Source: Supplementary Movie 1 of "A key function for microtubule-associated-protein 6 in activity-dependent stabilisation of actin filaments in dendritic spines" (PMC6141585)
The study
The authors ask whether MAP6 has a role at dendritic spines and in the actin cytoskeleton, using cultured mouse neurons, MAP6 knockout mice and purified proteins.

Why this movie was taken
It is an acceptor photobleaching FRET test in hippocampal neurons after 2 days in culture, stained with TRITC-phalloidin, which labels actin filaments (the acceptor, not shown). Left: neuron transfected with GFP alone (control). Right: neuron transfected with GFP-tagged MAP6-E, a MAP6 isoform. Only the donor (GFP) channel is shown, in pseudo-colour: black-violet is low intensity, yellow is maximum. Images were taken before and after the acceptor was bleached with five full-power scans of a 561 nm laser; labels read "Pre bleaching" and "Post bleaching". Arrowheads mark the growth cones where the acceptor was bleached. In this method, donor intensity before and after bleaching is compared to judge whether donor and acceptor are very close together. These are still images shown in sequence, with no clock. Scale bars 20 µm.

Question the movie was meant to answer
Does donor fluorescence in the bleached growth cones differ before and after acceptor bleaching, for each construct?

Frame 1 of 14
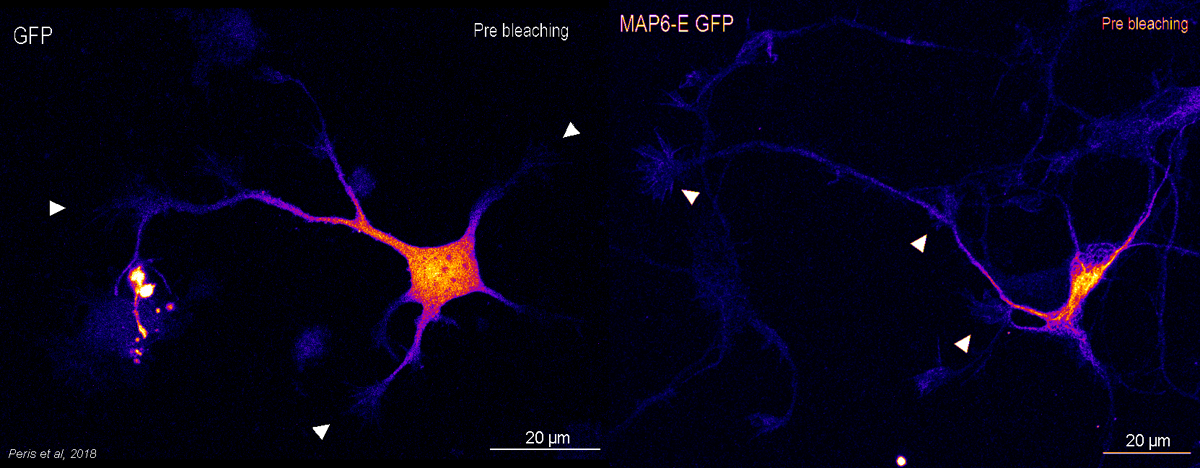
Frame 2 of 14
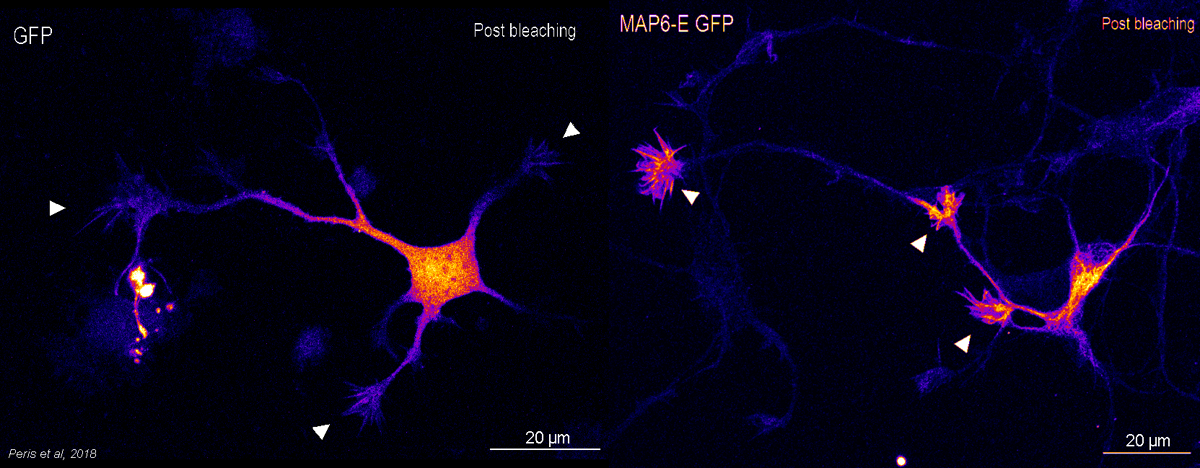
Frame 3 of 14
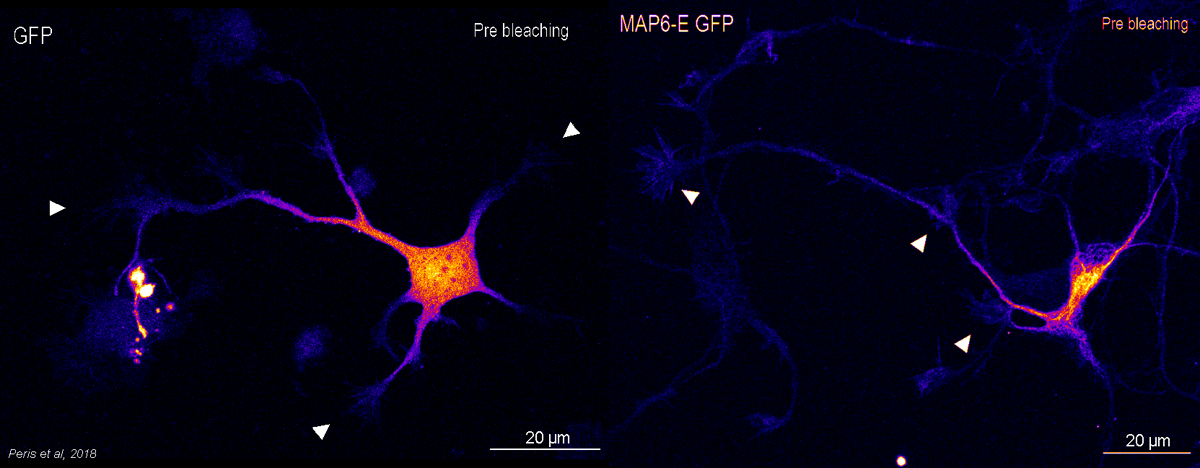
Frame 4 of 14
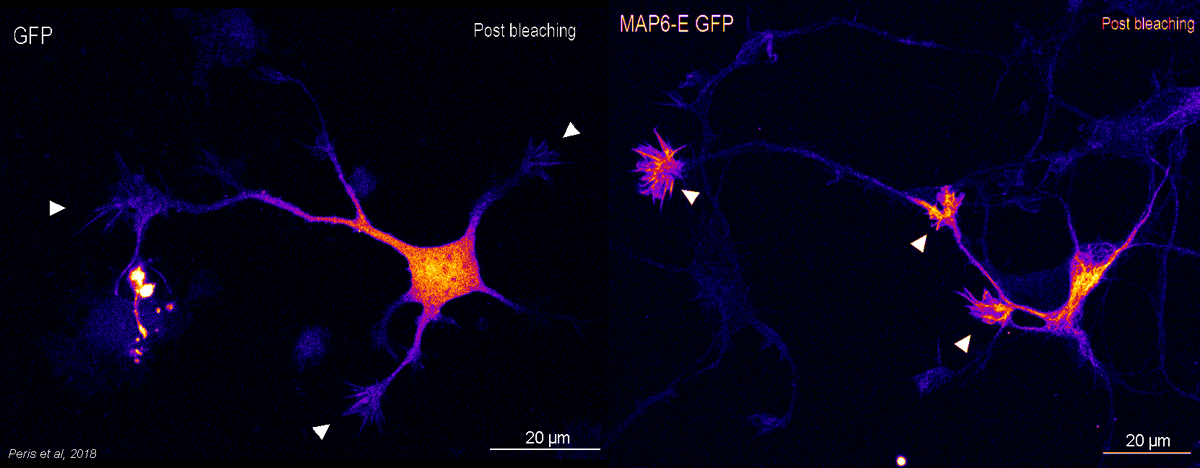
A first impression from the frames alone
The MAP6-E gain is larger than an ordinary mixed population of donors should allow. A five- to sevenfold rise corresponds to an apparent efficiency of about 80 to 86%, averaged over whole cones. That would require nearly every MAP6-E-GFP in the cone to lie within a few nanometres of a TRITC label, with almost no free or microtubule-bound molecules and near-complete phalloidin labelling. One possibility is an unusually complete and tight association with actin, helped by many acceptors per donor along a filament. Another is that display scaling, offset or an acceptor photoproduct inflates the ratio. These values are read from a pseudo-colour display, so this is a reason to examine raw data, not a measured efficiency.

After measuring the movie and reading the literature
Actin-FRET gain near physical limit; control also brightens
After the red actin stain was bleached, three of three marked growth cones carrying green MAP6 became about five to seven times brighter, near the most that energy transfer could give, but three of three control cones also brightened, so part of the gain may come from the bleached stain itself.

The cause of the large gain cannot be settled here: lifetime, acceptor-only cones and raw images are missing, and only one neuron and three cones per construct are shown.

The observation itself holds. After the actin stain TRITC-phalloidin was bleached, 3 of 3 MAP6-E-GFP cones rose 7.1-, 5.8- and 4.6-fold, apparent efficiencies 0.86, 0.83 and 0.78. The unbleached soma did not change (0.99) and unbleached neurites and cones changed by 6-21%. Display scaling, offset and drift are not the cause.

Is it too large for a mixed population? It is near a ceiling. A simple filament model with an acceptor on every protomer gives about 0.60-0.84 for a bound donor 5.2-6 nm from the axis, more in a bundle, less with partial labelling (assumed distances). Such values need nearly all donors bound, or an inflated ratio.

The control gives a reason to suspect inflation. GFP alone should show no transfer, yet 3 of 3 GFP cones brighten 2.5- to 3.8-fold, with filopodia that were barely seen before. Their gain is mostly unrelated to how much GFP was present: slopes 0.08, 0.50 and 0.11, intercepts 6.5-10.8 units; only the 0.50 differs from zero. In 3 of 3 MAP6-E cones the gain instead scales with the starting signal, slopes 3.3-5.8, again with a positive intercept. Subtracting the mean control gain leaves 0.74-0.83, so a control-sized added signal does not explain the MAP6 gain. A larger one might: bleaching looks more complete in the MAP6 panel, and in the one axon profile measured the pre-bleach signal stays low while the post-bleach signal peaks where actin is bright. In 2 of 3 cones the starting signal lies within the range of apparently untransfected structures, so the true donor denominator is unknown.

The paper already plots this range: mean 52%, single cones to about 85%. Its GFP mean is 1.4%, but the three GFP cones it displays lie above every plotted GFP point by my eye reading; ROI or correction may differ. Methods list acceptor-only controls without values. Inflation by acceptor photoproduct is a known problem with a known correction, though other dyes gave only dim products.

I favour real MAP6-dependent dequenching plus an added stain-derived signal (about 50%), with mostly photoproduct (28%) and nearly complete binding (18%) still open. The efficiency should not be read as a bound fraction. Next: donor lifetime, unlabelled-donor cones bleached at equal dose, and efficiency plotted against donor brightness.

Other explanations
(1) Mostly acceptor photoproduct or other bleach-induced green signal, about 28%. For: 3 of 3 control cones rise additively; positive intercepts in 3 of 3 MAP6-E cones; in 1 of 1 axon profile the pre signal stays at 15-32 units across the bleached box while post peaks at 166 where phalloidin is bright; acceptor loss looks more complete in the MAP6 figure than in the GFP figure. A proportional gain alone does not exclude it, since stain crosstalk before bleaching would also follow phalloidin. Against: 4.6-4.8-fold larger gain than control; paper's near-zero mean GFP control; acceptor-only control listed in Methods, though without values; photoblued products of two other dyes were dim at 488 nm.
(2) Almost pure FRET with near-complete actin association, about 18%. For: E about constant with pre level in the left cone (0.86-0.88) and only slightly falling in the others (0.87-0.80, 0.89-0.83). Against: control rise; geometric ceiling; post-bleach signal per cone box (87-145 thousand units) is large against 281 thousand for the MAP6 soma box, while in the GFP cell it is 12-50 against 552 thousand.
(3) Display scaling, offset, saturation, drift, about 2%. Against: stable soma, near-linear display, offset test, gain confined to bleached areas.
(4) Other, including dequenching unrelated to MAP6-actin binding, about 2%.

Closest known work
Nearest: PMC6141585 (source, opened) reports the effect and plots values up to about 85%. Left as new: the size near the geometric ceiling, the additive rise in its own control images, and the proportional-plus-additive split.
PMC2571114 (AccPbFRET, opened): states that acceptor photoproduct in the donor channel overestimates efficiency and gives the correction. Same mechanism; not applied to MAP6 or TRITC-phalloidin.
PMC11543600 (opened): photoblueing of organic dyes; in the parts read tests ATTO and Abberior dyes, not TRITC, and finds the products dim at 488 nm, against a large photoproduct.
PMC6268795 (opened): warns of photoconversion artefacts in acceptor bleaching of fluorescent proteins.
PMC13183658 (opened): paraformaldehyde gave false-positive acceptor-bleach FRET for claudins, but it saw no photoconversion; different fluorophores.
PMC8131560 (MAP6 review, opened) cites the actin binding; passages read do not re-examine the FRET. PMC4272302 (opened): MAP6 outside microtubules, no actin FRET in passages read. PMC12305204 (abstract only): rhodamine-phalloidin density along filaments is uneven.

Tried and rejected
Rejected: frame-to-frame rescaling, offset error, saturation, drift. First cone measurement included white arrowheads and a scale bar in the background (E 0.73-0.77 for MAP6-E); replaced in a check. First intensity bins used a post-bleach threshold that biases E upward in dim bins; repeated without it in a check, same result. In a check the right MAP6-E cone showed no relation of gain to pre signal (r 0.02); excluding the bright shaft gives r 0.52. One of three GFP cones has a weakly positive slope, so 'additive' is not exact there. Apparently untransfected neurites in the bleach boxes gained only about 1 unit, too faint to decide. Phalloidin match is by eye only. Which neuron each marked cone belongs to could not be settled.

